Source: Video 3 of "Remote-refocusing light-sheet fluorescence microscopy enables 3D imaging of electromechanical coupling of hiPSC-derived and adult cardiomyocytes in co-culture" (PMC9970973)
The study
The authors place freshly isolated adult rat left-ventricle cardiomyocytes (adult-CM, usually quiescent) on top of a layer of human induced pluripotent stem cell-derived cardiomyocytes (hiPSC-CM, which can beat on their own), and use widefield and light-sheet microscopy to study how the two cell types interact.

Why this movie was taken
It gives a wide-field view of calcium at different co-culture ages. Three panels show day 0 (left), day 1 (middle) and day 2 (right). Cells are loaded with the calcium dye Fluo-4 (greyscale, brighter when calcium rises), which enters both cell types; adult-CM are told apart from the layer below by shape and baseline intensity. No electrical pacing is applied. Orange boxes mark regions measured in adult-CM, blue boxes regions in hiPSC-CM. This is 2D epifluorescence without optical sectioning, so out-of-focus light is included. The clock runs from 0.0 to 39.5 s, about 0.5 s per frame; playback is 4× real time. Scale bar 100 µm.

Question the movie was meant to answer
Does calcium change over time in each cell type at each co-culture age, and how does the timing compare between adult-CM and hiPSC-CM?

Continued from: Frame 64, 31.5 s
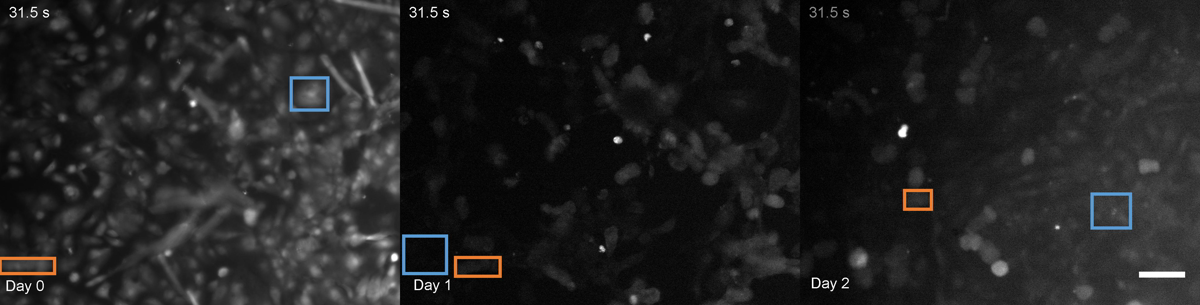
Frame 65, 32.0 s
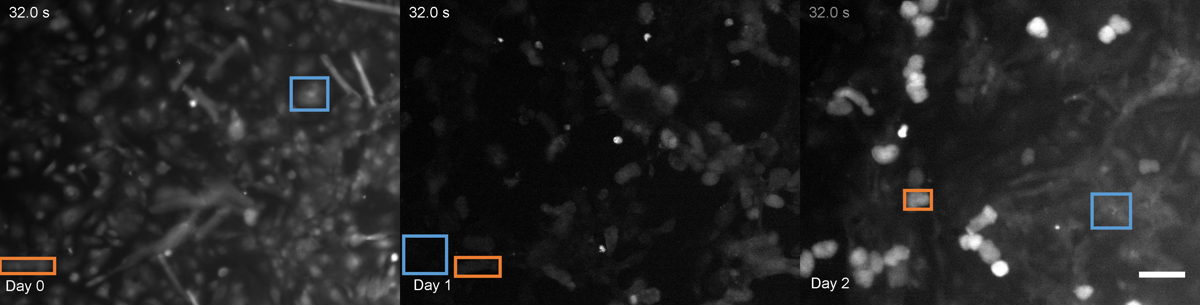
On day 2 the co-culture fires its fourth shared beat, between 31.5 and 32.0 s and 9.5 s after the third, so the slow pacing continues. The hiPSC-CM strands, including those in the blue box, and adult cells across the field raise calcium within one frame, again fitting a shared action potential. The boxed adult cell responds, unevenly and less than many neighbours; the cell above it stays flat a fourth time.

The oval cell fills strongly although its private release ended only about 1 s earlier. Its store and release channels therefore recover enough to answer a beat well before its usual 3.5-4 s cycle ends, so that cycle is probably not set by basic recovery alone. The upper rod of the lower chain, late last time, is already bright, so its delay varies.

The lower-edge cell flared one frame before the beat, but many such releases recruit nobody, so coincidence is likelier than triggering. The day 0 layer keeps dimming; day 1 shows no beat.

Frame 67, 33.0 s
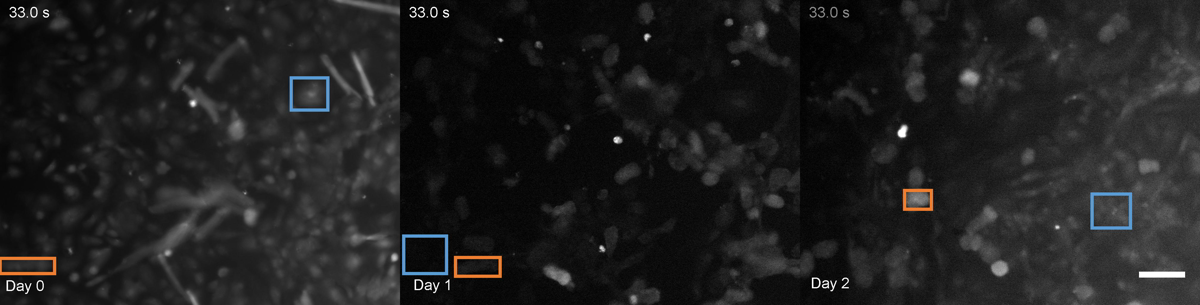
On day 2 the adult cells clear the fourth shared beat while the boxed one is still releasing calcium. Most adult cells, including the oval cell and the chains, lose much of their signal by 32.5 s. The boxed cell instead brightens, slightly unevenly, to its peak at 32.5 s and falls by 33.0 s. It has now peaked late on three consecutive beats, so the lag belongs to this cell. Slow inward spread of release after T-tubule loss remains the likeliest cause, though late excitation is possible. The hiPSC-CM strands decline more gradually, and the round cell ending the lower chain again decays slowly.

The cell in the right-hand upper chain, not visibly recruited at 32.0 s, flares alone at 33.0 s. It has lit at 6.5, 13.0, 20.0, 27.0 and 33.0 s, a steady 6-7 s rhythm that met a beat only once, at 13.0 s, probably by coincidence. Its store and release channels evidently work, so missing the beats probably reflects weak coupling rather than an inability to release calcium.

On day 1 an elongated cell near the boxed rod flares alone at 33.0 s while both boxes stay dark. The day 0 layer fades slightly further.

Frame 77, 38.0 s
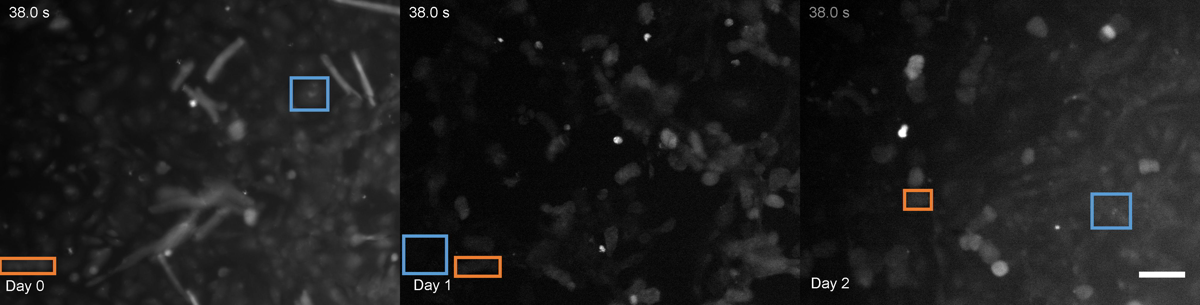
On day 2 the adult cells return to private store release, with no fifth shared beat by 6 s after the fourth; the boxed cell has nearly cleared by 34.0 s and stays dim. The oval cell carries a new wave from one end at 34.5 s to the other at 35.5 s. It starts 2.5 s after the beat and about 5 s after its last private wave, longer than its usual cycle. The beat therefore probably reset it, as expected if a beat empties a store that must reload before a wave can start; a refractory pause after a stimulated release, followed by aligned spontaneous ones, is known in rat muscle (PMC6062622).

The upper-edge pair that rose together near 29 s now fires separately, one bright by 37.0 s and the other at 38.0 s, favouring coincidence over electrical triggering then. A cell in the left-hand upper chain also flares at 38.0 s, again stopping at its dark partner.

Day 1 cells flicker individually, with both boxes dark, 23 s after their only beat. On day 0 a rod in the upper centre, which had gained little of its own in the shared beat, raises calcium along its whole length between 35.0 and 35.5 s, nearly doubling its signal by 36.0 s and staying high. Its outline and the surrounding layer do not change, so this is a private, prolonged adult-cell release, perhaps a sign of calcium overload.

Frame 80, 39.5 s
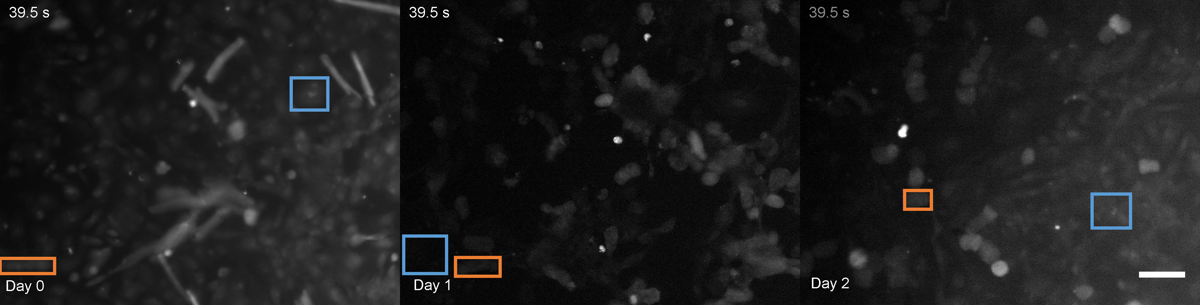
On day 2 the adult cells end the movie in private store release, with no fifth shared beat 7.5 s after the fourth. The oval cell near the boxed adult fires another wave: calcium rises at one end at 38.5 s, is highest at the other by 39.0 s and fades by 39.5 s. That is 4 s after its last wave began, its usual interval when no beat intervenes. In the left-hand upper chain, the last signal sits beside a partner that stays dark. A lower-edge cell flares at 39.5 s.

At the upper edge, a touching neighbour lights at 39.0 s as the first cell fades, as it did at 3.5 and 20.0 s. It again starts on its far side, so calcium crossing their border is unlikely; a weak electrical influence or chance remains possible.

Day 1 cells flicker singly with dark boxes. The day 0 layer is steady, but its upper central rod still holds raised calcium 4 s after its jump. The movie contains one shared beat on day 0, one on day 1 and four on day 2. Adult cells therefore join the layer's firing at every age, but one dish per age cannot establish a trend, and 0.5 s sampling cannot show who leads.

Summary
Unpaced hiPSC-CM and adult rat myocytes share occasional beats. Fluo-4 rises across the field within one 0.5 s frame, too fast for a relayed calcium wave. This fits an action potential opening L-type channels and triggering sarcoplasmic reticulum release, probably paced by the layer and passed through gap junctions, though mechanical triggering is not excluded. Day 2 beat at 5.0, 13.0, 22.5 and 32.0 s; day 1 once, at 15.0 s; day 0 once, beginning faintly at 29.0 s and strong by 29.5 s. Recruitment was incomplete in every dish.

Most recruited adult cells peaked and cleared sooner than the layer. The layer peaked about half a second to a second after the beat became visible on days 0 and 1, and on day 2 it was only half risen at 22.5 s when many adult cells were near peak. This fits fast store release in adult cells and slower inward spread and uptake in immature hiPSC-CM, which lack T-tubules (PMC5808345).

Between beats, individual adult cells flared separately, often on days 1 and 2. Some day 2 signals crossed a cell at tens of µm per second, as ryanodine-receptor waves do. Day 0 was quieter, but a few single cells flickered, and one rod held raised calcium from 35.5 s to the end.

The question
Largely answered for coincidence, not for order. Calcium changes in both cell types at every age, and adult transients coincide with layer beats to within about one frame. The day 1 link holds: its boxed layer region is dim but doubles its signal, peaking at 15.5 s, one frame after the boxed adult. On day 0 the boxed adult made over 90% of its rise by 29.5 s and peaked at 30.0 s, while the blue box peaked at 30.5 s. The boxed day 2 adult cell is an exception, often peaking with or after the layer. Half-second sampling cannot show who fires first, out-of-focus light mixes the signals, and one dish per age with one to four beats cannot establish a trend.

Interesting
First, beats may reset private release on day 2. The oval cell restarted 2.5-3.5 s after all four beats, and two upper-edge cells 4.5-6.5 s after them. An unrecruited cell in the right-hand upper chain instead kept its own 6-7 s rhythm through the beats. Each shared beat would empty the store and restart refilling. Randomly shifted beat times match such regular delays about one time in 15, so confidence is moderate. Test with paced beats at varied times, caffeine and ryanodine-receptor inhibition.

Second, the boxed day 2 adult cell peaked a frame after most neighbours on three beats (13.5, 23.0, 32.5 s); the true lag is under half a second. T-tubule loss could slow inward release, or excitation could arrive late. The lag is clear, its cause uncertain. Test with membrane staining and fast line scans alongside a voltage dye.

Third, some adult cells never join. The right-hand chain cell releases calcium well but does not follow beats, so weak coupling is likely; the cell above the boxed one stays nearly flat throughout and may instead be damaged. On day 0 the upper central rod gained little of its own in the beat, yet jumped alone at 35.5 s. Confidence is moderate. Test with connexin-43 staining, dye transfer, gap-junction block and direct stimulation.

